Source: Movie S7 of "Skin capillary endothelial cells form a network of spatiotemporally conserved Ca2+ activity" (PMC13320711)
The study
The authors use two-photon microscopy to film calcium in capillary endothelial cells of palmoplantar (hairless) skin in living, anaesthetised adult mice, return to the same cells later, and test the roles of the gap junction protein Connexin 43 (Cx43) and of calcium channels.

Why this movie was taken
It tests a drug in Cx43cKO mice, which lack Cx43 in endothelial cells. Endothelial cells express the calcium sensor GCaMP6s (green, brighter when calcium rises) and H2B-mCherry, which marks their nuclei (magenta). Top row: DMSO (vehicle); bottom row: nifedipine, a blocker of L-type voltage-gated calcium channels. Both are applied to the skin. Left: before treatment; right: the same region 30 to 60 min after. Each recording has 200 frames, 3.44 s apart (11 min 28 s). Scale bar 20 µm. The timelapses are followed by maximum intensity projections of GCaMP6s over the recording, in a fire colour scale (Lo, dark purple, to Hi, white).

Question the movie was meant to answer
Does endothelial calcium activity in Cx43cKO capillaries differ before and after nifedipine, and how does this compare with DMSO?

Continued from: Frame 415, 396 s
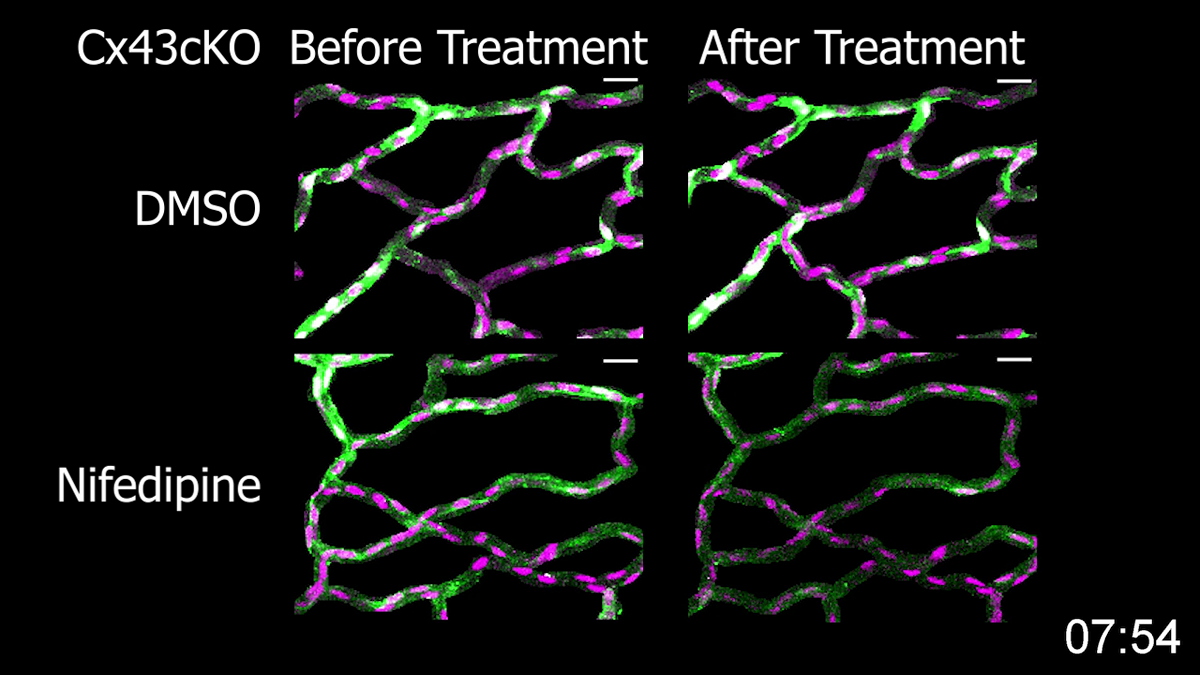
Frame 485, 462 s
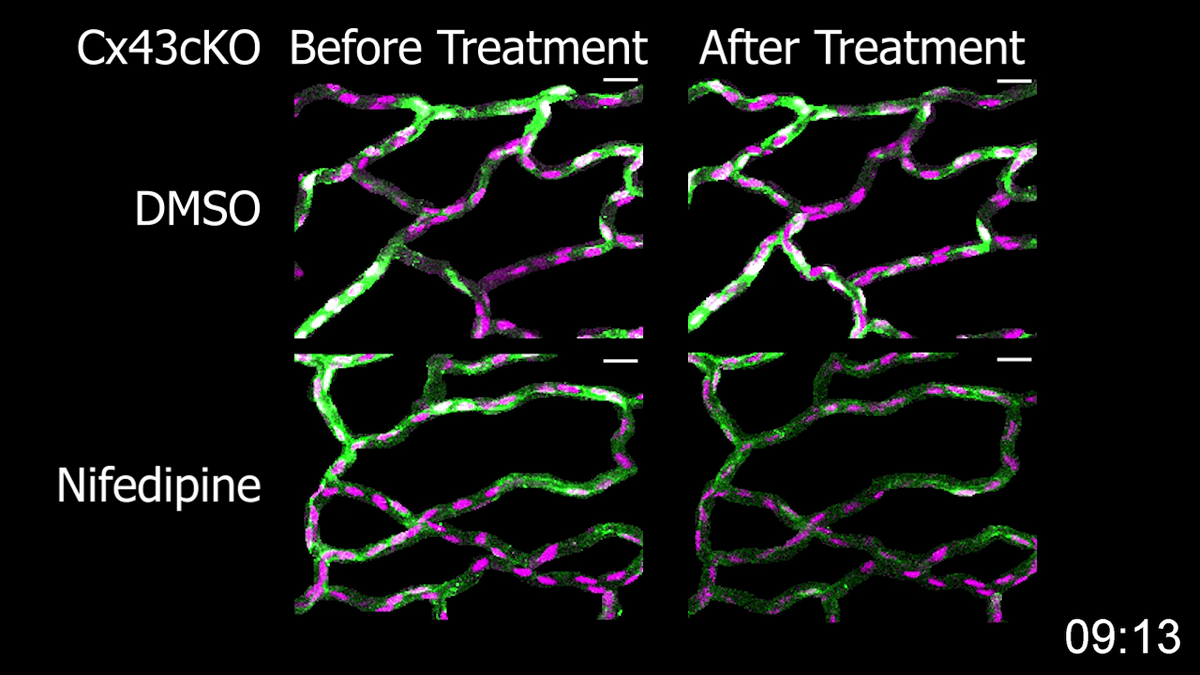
Vehicle-treated endothelial cells redistribute their activity again, with neighbours moving in opposite directions. After DMSO, the right-hand branch point loses its plateau, falling to intermediate calcium by 9:13 while the vessel just below it is low. The upper-left diagonal segment brightens briefly at its lower end from about 8:46, then its upper part rises abruptly at 9:13, as does the upper part of the lower connecting capillary. The lower-left plateau persists throughout. A drug or flow effect shared by the whole network would not easily produce such opposite changes; separately timed release and clearance in each cell fits better. Before DMSO, cells at and below the upper-right branch point rise from about 8:56, and the lower connecting capillary keeps firing intermittently, strongly again from 9:06.

Before nifedipine, the upper plateaus hold, while the short lower-right branch settles to low calcium.

After nifedipine, the middle-vessel patch persists and the upper horizontal vessel brightens left of the loop junction around 8:32. Toward its right end the same vessel then shows one of the largest rises under the drug: signal climbs from about 8:25, peaks near 8:46 and is still raised at 9:13. Residual signalling is sparse, but a responding cell can still make a large, prolonged rise.

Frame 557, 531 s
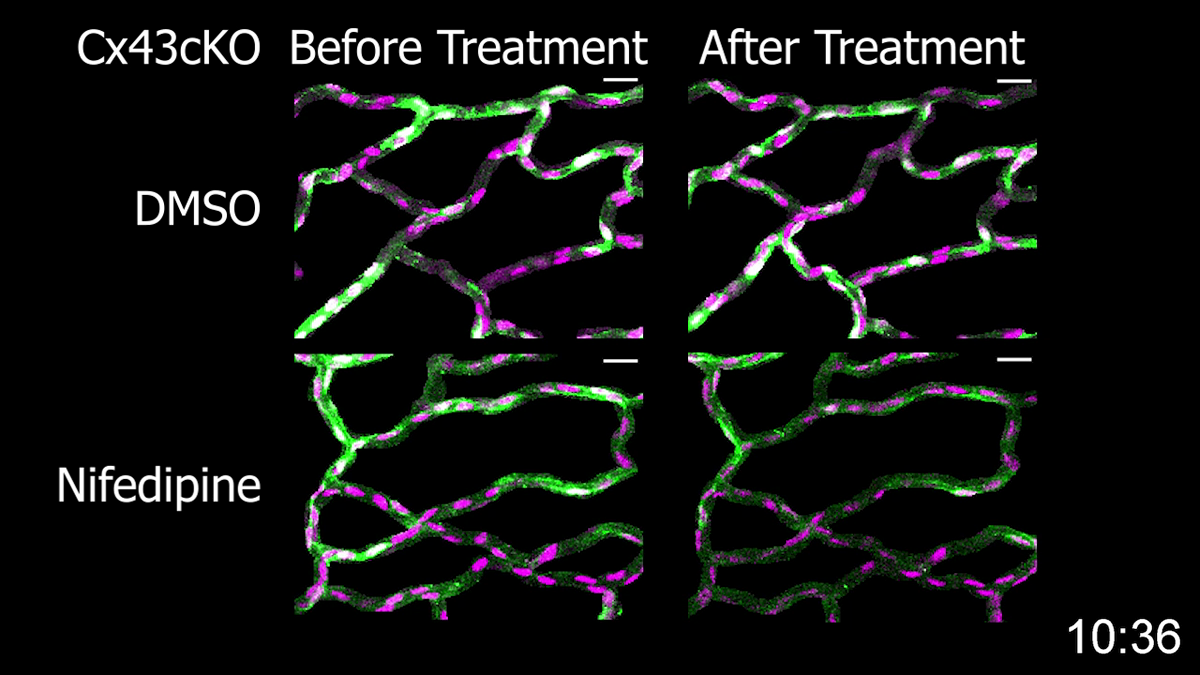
Untreated endothelial cells still pass between raised and resting calcium late in the recordings, so depletion of their stores is not silencing the network. Before nifedipine, the right end of the upper horizontal vessel dips at 9:27 to 9:41 while the vessel just below its junction rises; the upper stretch recovers by 9:55 as the lower one fades. This exchange between adjoining stretches argues against a shared drive, although staggered coupling cannot be excluded. The short lower-right branch, recently quiet, is raised again by 10:22.

Before DMSO, the lower connecting capillary clears, the bottom of the lower-right branch rises from about 9:41, and the vessel below the upper-right branch point weakens by 10:36. After DMSO, the upper part of the lower connecting capillary holds its strongest rise so far for about a minute before declining, and the upper-left diagonal segment ends its rise of over a minute by 10:36. The lower-left plateau mostly persists, probably through sustained entry, although its middle dims.

After nifedipine, the left-hand vessel rises well over twofold around 9:47 to 9:54 and clears by 10:08, the upper arm of the right-hand loop about doubles at 10:33 to 10:40, and the middle-vessel patch survives. Residual signalling remains local, but single cells can still respond strongly relative to rest.

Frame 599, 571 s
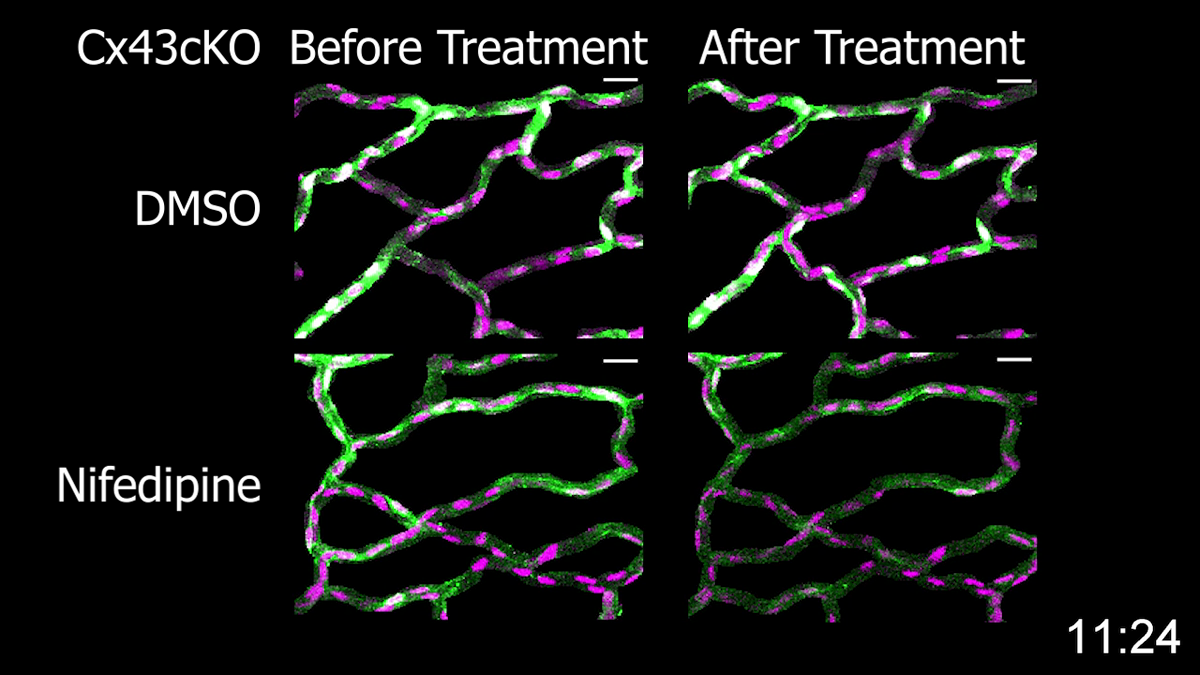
Endothelial cells in all four recordings still change state up to 11:21, the last new time point. The frame stamped 11:24 repeats earlier states, those of 8:57 in three recordings and of 1:05 after nifedipine, so its abrupt changes are not calcium events.

After DMSO, the lower-left plateau fills in along its lower stretch from about 11:00, by spread or by recruitment of a neighbour, while the upper-left branch point and its diagonal segment are low at 11:21. Before DMSO, cells near the branch point at the end of the upper-left diagonal segment rise from about 11:00, peak near 11:10 and then ease. Before nifedipine, a patch near the lower-right junction peaks around 10:57 to 11:04 and fades, the short lower-right branch rises abruptly at about 11:00 and stays high, and the stretch just above the crossing and the left-hand vessel rise toward the end. Untreated and vehicle-treated networks thus still start large rises after 11 minutes.

After nifedipine, the patch beside the loop junction in the upper horizontal vessel fires at 10:57 to 11:07, the same site that was raised until about 7:40, and cells at the upper-left branch point about double their signal around 11:03 to 11:10. The residual activity therefore comes partly from recurrently active cells, while most stay low.

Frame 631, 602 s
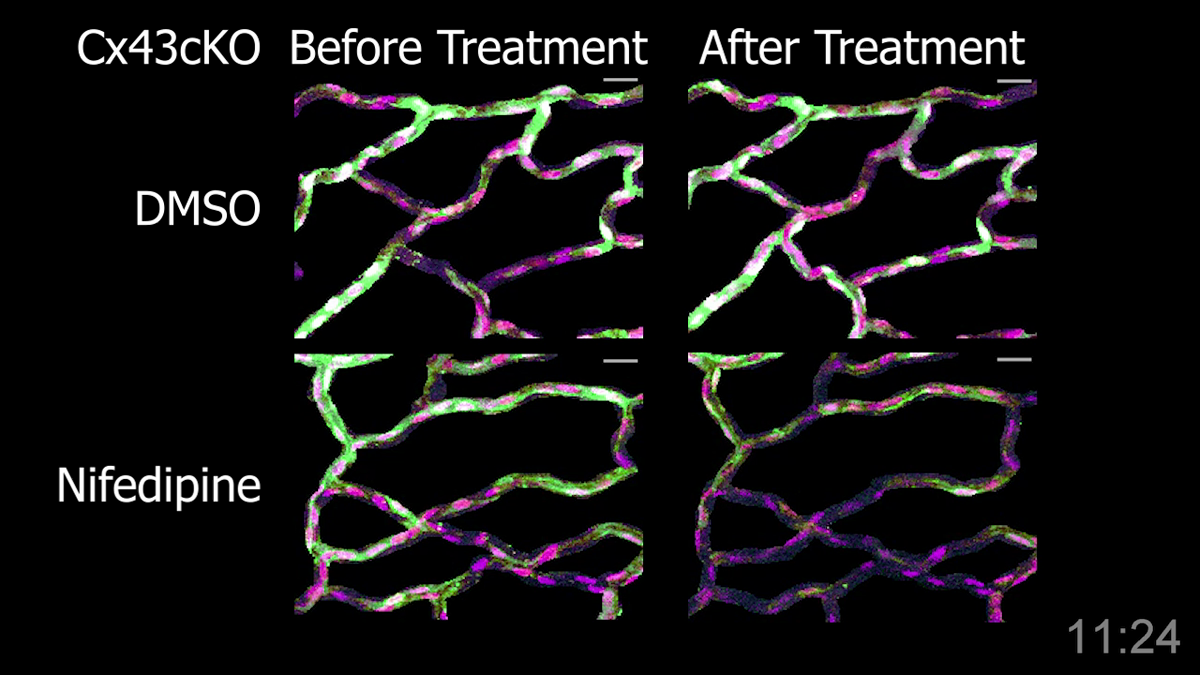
The recording ends here: the clock stays at 11:24 while a repeated earlier frame fades into the maximum projections, so the brightening and dimming in this interval are not new calcium events. The emerging projection instead gathers the highest GCaMP6s signal each place reached in over 11 minutes.

Even half blended, it begins to separate cells that were merely resting in the displayed frame from cells that stayed low throughout. The short lower-right branch before nifedipine, which rose and cleared repeatedly, gains signal, as do stretches around the upper-right branch point after DMSO. After nifedipine, many lower vessels take on the low end of the scale, while the upper and upper-left vessels and the middle-vessel patch keep more, matching sites that fired or stayed raised.

A peak map cannot tell one brief event from a long plateau, and fainter optics after nifedipine, strongest in those lower and left vessels, could also lower it.

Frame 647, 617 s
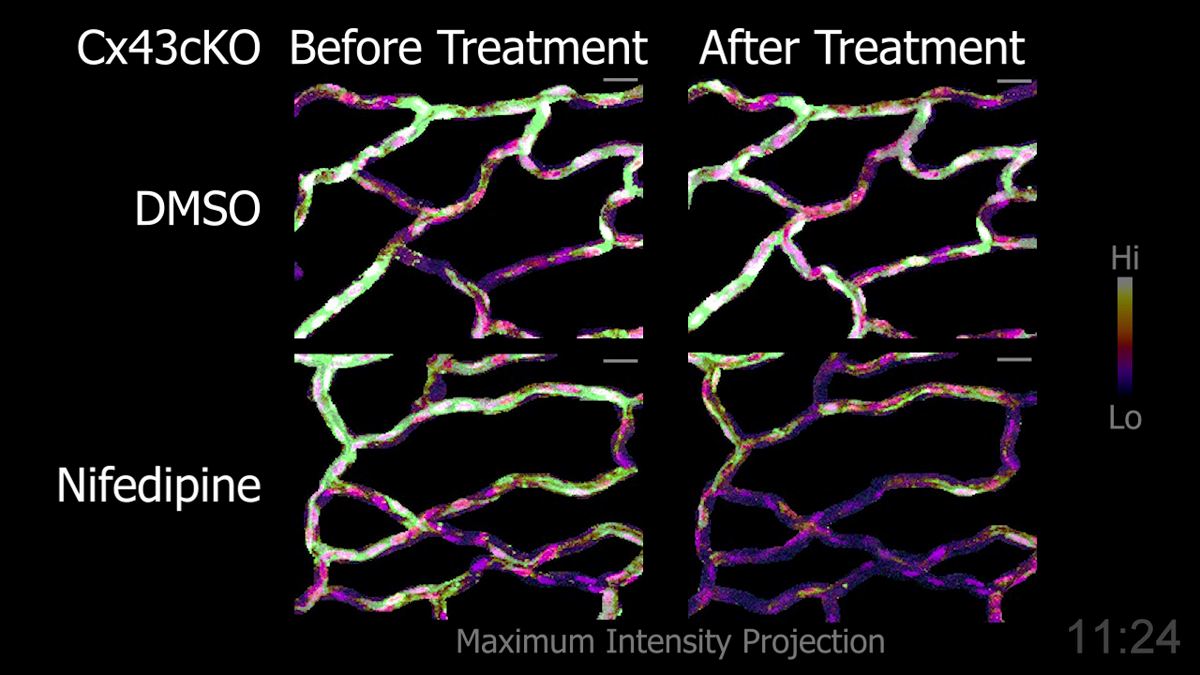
No new calcium event occurs here, because the clock stays at 11:24 and the recording is still blending into its peak map. The clearer projection suggests that nifedipine leaves an uneven pattern of endothelial activity rather than uniform silence. The upper horizontal vessel, the right end of the middle vessel and the upper arm of the right-hand loop keep higher peaks, and the upper-left vessel keeps intermediate ones, matching the sites that fired or stayed raised. The left part of the middle vessel and many lower vessels sit near the low end, so their cells probably made few large rises in over 11 minutes. Nuclei in the left and bottom vessels are also about half as bright as before the drug, however, so smaller rises there could be hidden.

Before DMSO, some stretches also look low, including part of the vessel running right from the lower branch point, so quiet cells are not unique to the drug. Because the displayed frame still contributes, these levels remain provisional.

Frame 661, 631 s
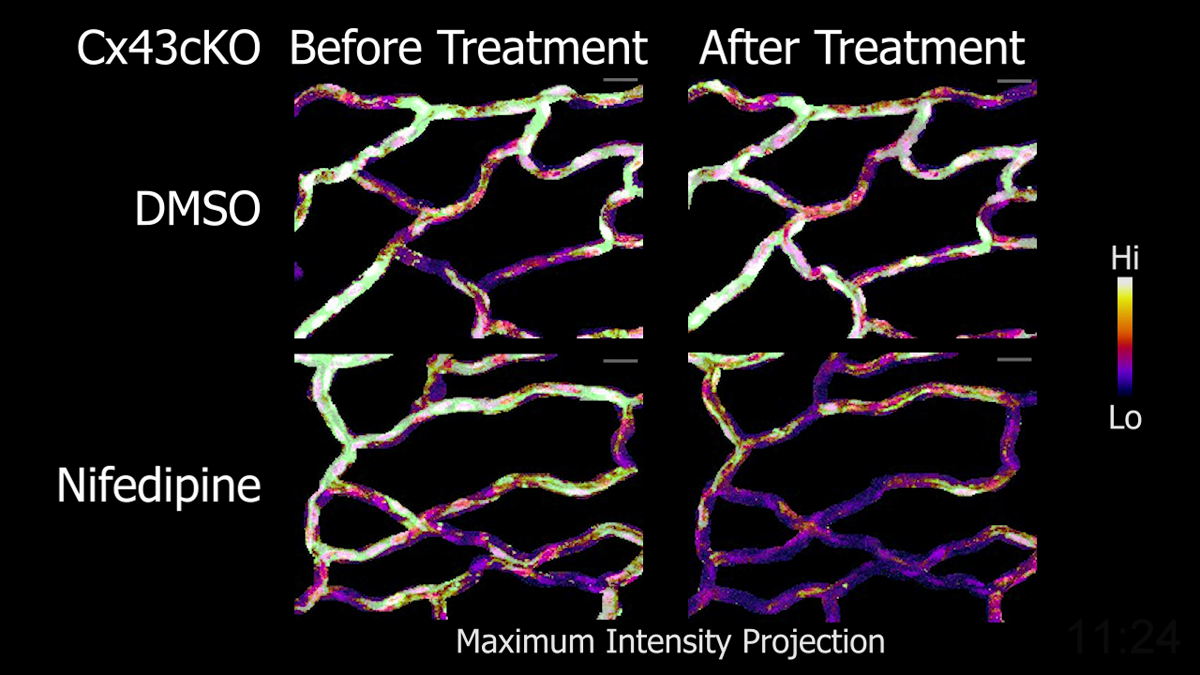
No new calcium event occurs. The displayed live frame fades further, and the peak map still points to the same set of endothelial cells staying responsive after nifedipine: those along the upper horizontal and upper-left vessels, near the right end of the middle vessel and in the upper arm of the right-hand loop. Most lower vessels stay near the low end, whereas several of them reached high peaks before the drug.

DMSO gives a useful contrast, because its peaks move in both directions. The lower connecting capillary and the vessel running right from its branch point peak higher after DMSO, while parts of the upper vessel look lower. Nuclei of that capillary also brighten steadily during the recording after DMSO, so part of its gain is probably a drift into focus. Cells without Cx43 thus vary even with vehicle, but nifedipine's drop is broader and mostly one way. That fits L-type channels supporting calcium, directly or through mural cells and flow, though fainter optics exaggerate it. Single regions cannot establish the effect's size.

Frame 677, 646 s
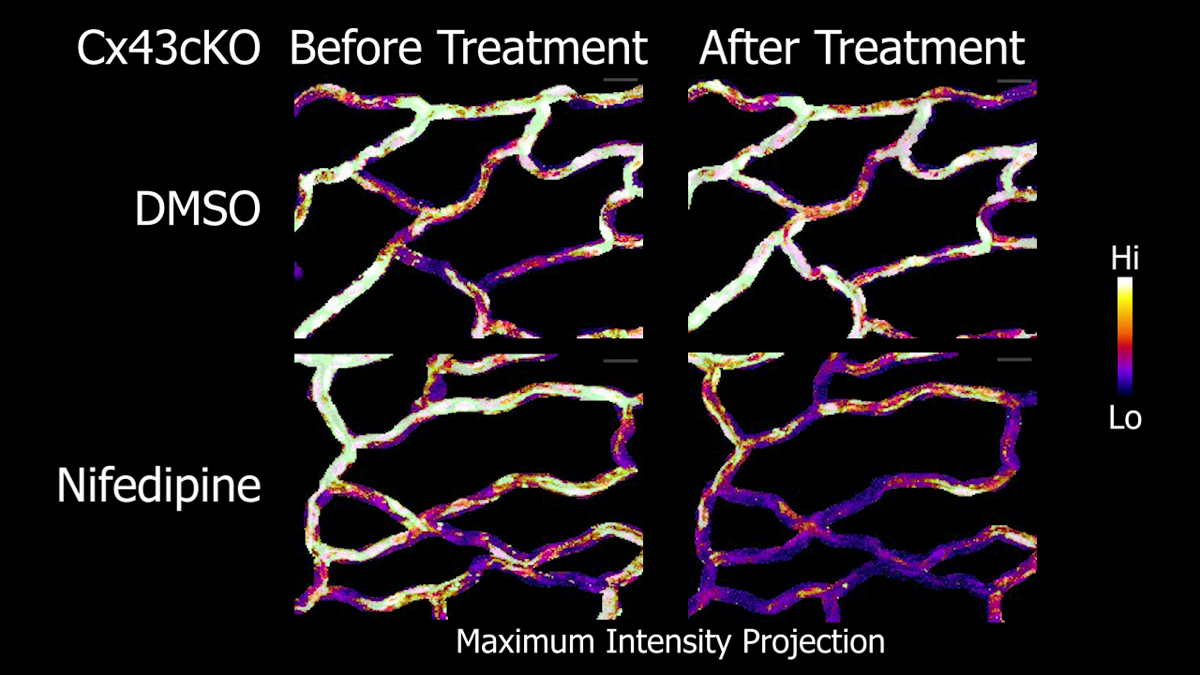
The peak map is now almost free of the displayed live frame, and no new calcium event occurs. It shows that nifedipine's drop differs from place to place. The stretch left of the lower crossing and the short lower-right branch both reached high peaks before the drug, but afterwards they lie mostly near the low end. The right end of the middle vessel and the upper arm of the right-hand loop still reach high values in places, as do parts of the upper-left vessel.

The nuclear marker helps to sort these cases. Left of the crossing, nuclei dimmed almost as much as GCaMP6s, by 45% against 54%, so optical loss explains most of that contrast. In the short lower-right branch, nuclei lost only 13% while GCaMP6s lost 45%, and along the upper horizontal vessel 23% against 44%, so there calcium itself probably fell. Some cells may rely more on L-type-dependent entry, directly or through mural cells and flow, while others still release stores or use other channels. Nifedipine thus probably reduces calcium activity here without abolishing it, whereas DMSO leaves high peaks across most of its network.

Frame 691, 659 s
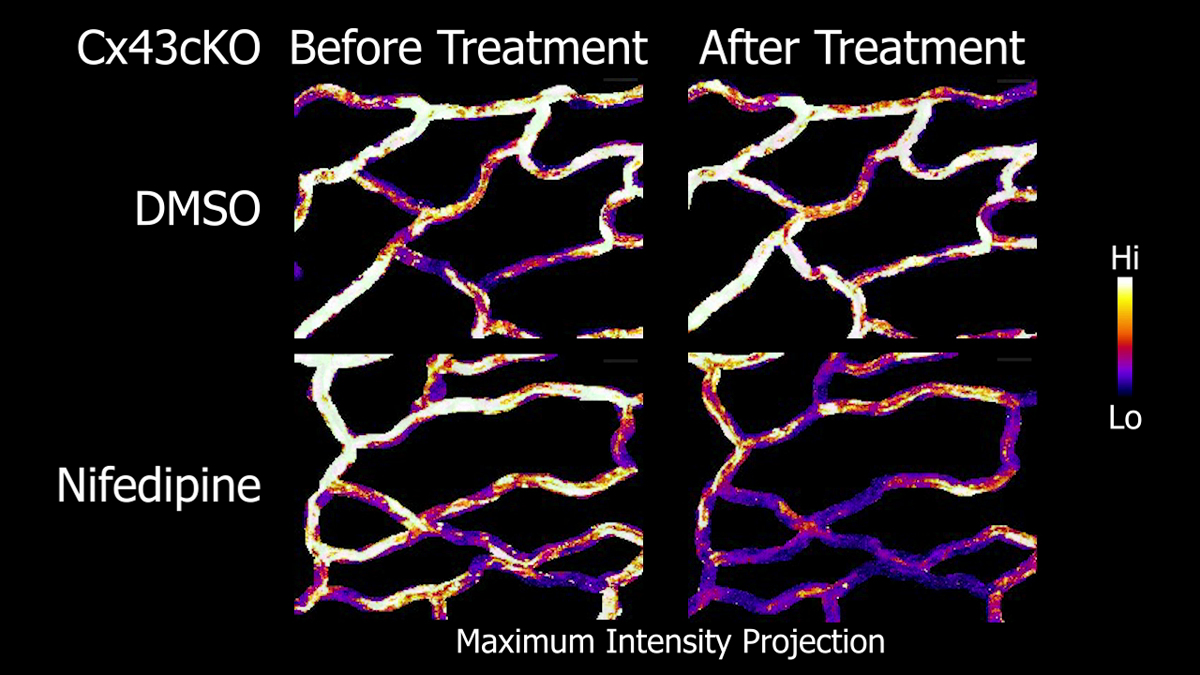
No new calcium event occurs. The remaining blend with the displayed live frame clears, and the peak pattern holds, so the earlier readings of the map stand. After nifedipine, the highest peaks lie in narrow strips along one side of the tube, as at the right end of the middle vessel and in the upper arm of the right-hand loop. Such strips probably trace single endothelial cells, or parts of them, that still raise calcium beside quieter neighbours.

Much of the DMSO network and of the upper vessels before nifedipine sits at the top of the scale, so a modest vehicle effect could be hidden and nifedipine's drop understated there. In the lower and left vessels, by contrast, dimmer optics overstate the drop. Even so, in these regions calcium activity without endothelial Cx43 persists in vehicle and appears reduced with nifedipine. This fits a contribution from L-type channels, but it does not show whether those channels act in the endothelium itself or through mural cells and flow.

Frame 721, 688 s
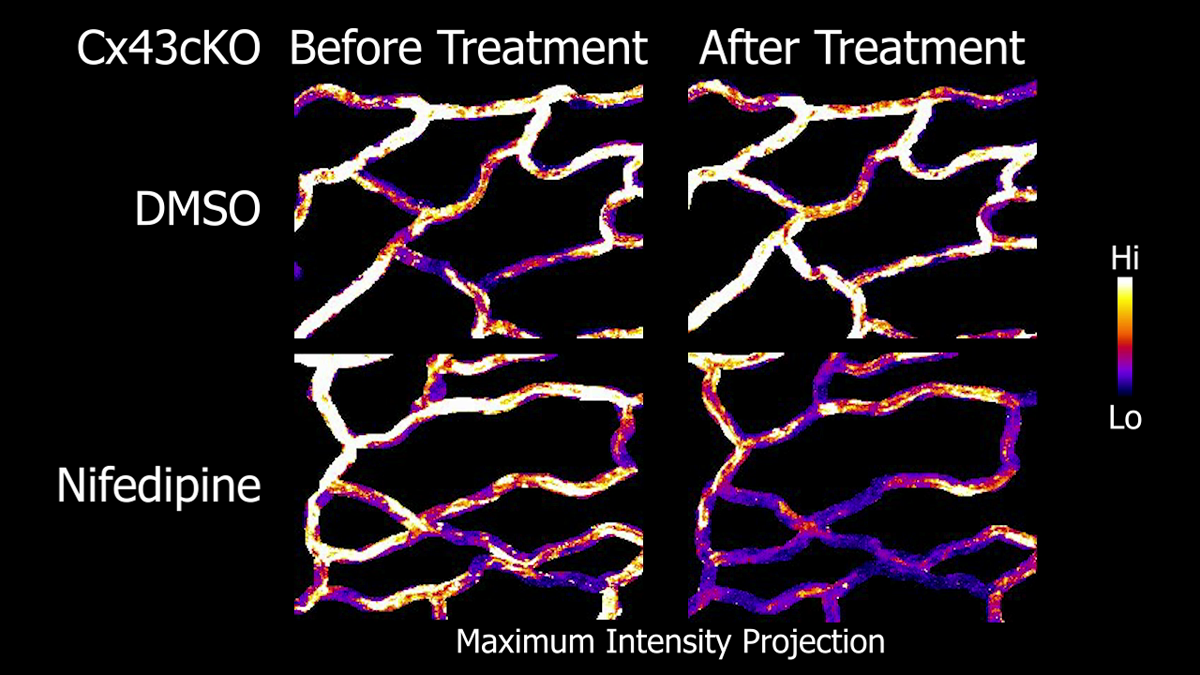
No new calcium event occurs: the recording is over and the peak map is now final, with the live frame gone and the pattern unchanged. After nifedipine, a high peak sits in the upper horizontal vessel right beside its loop junction, where calcium was raised from about 6:00 to 7:40 and fired briefly around 11:00. The lasting middle-vessel patch leaves a similar mark, so high peaks here record both short events and long plateaus. Several high stretches end abruptly against low ones, as along the left-hand vessel, probably at borders between endothelial cells that respond differently.

In these regions, then, Cx43-deficient endothelium remains active with vehicle, while after nifedipine fewer cells respond and long plateaus are scarcer. L-type channels probably support part of this activity, directly or through mural cells and flow, with stores or other entry routes sustaining the rest. Dimmer optics after nifedipine make the map overstate the loss. Without a Cx43-positive control here, the movie cannot show whether losing Cx43 changes the drug's effect.

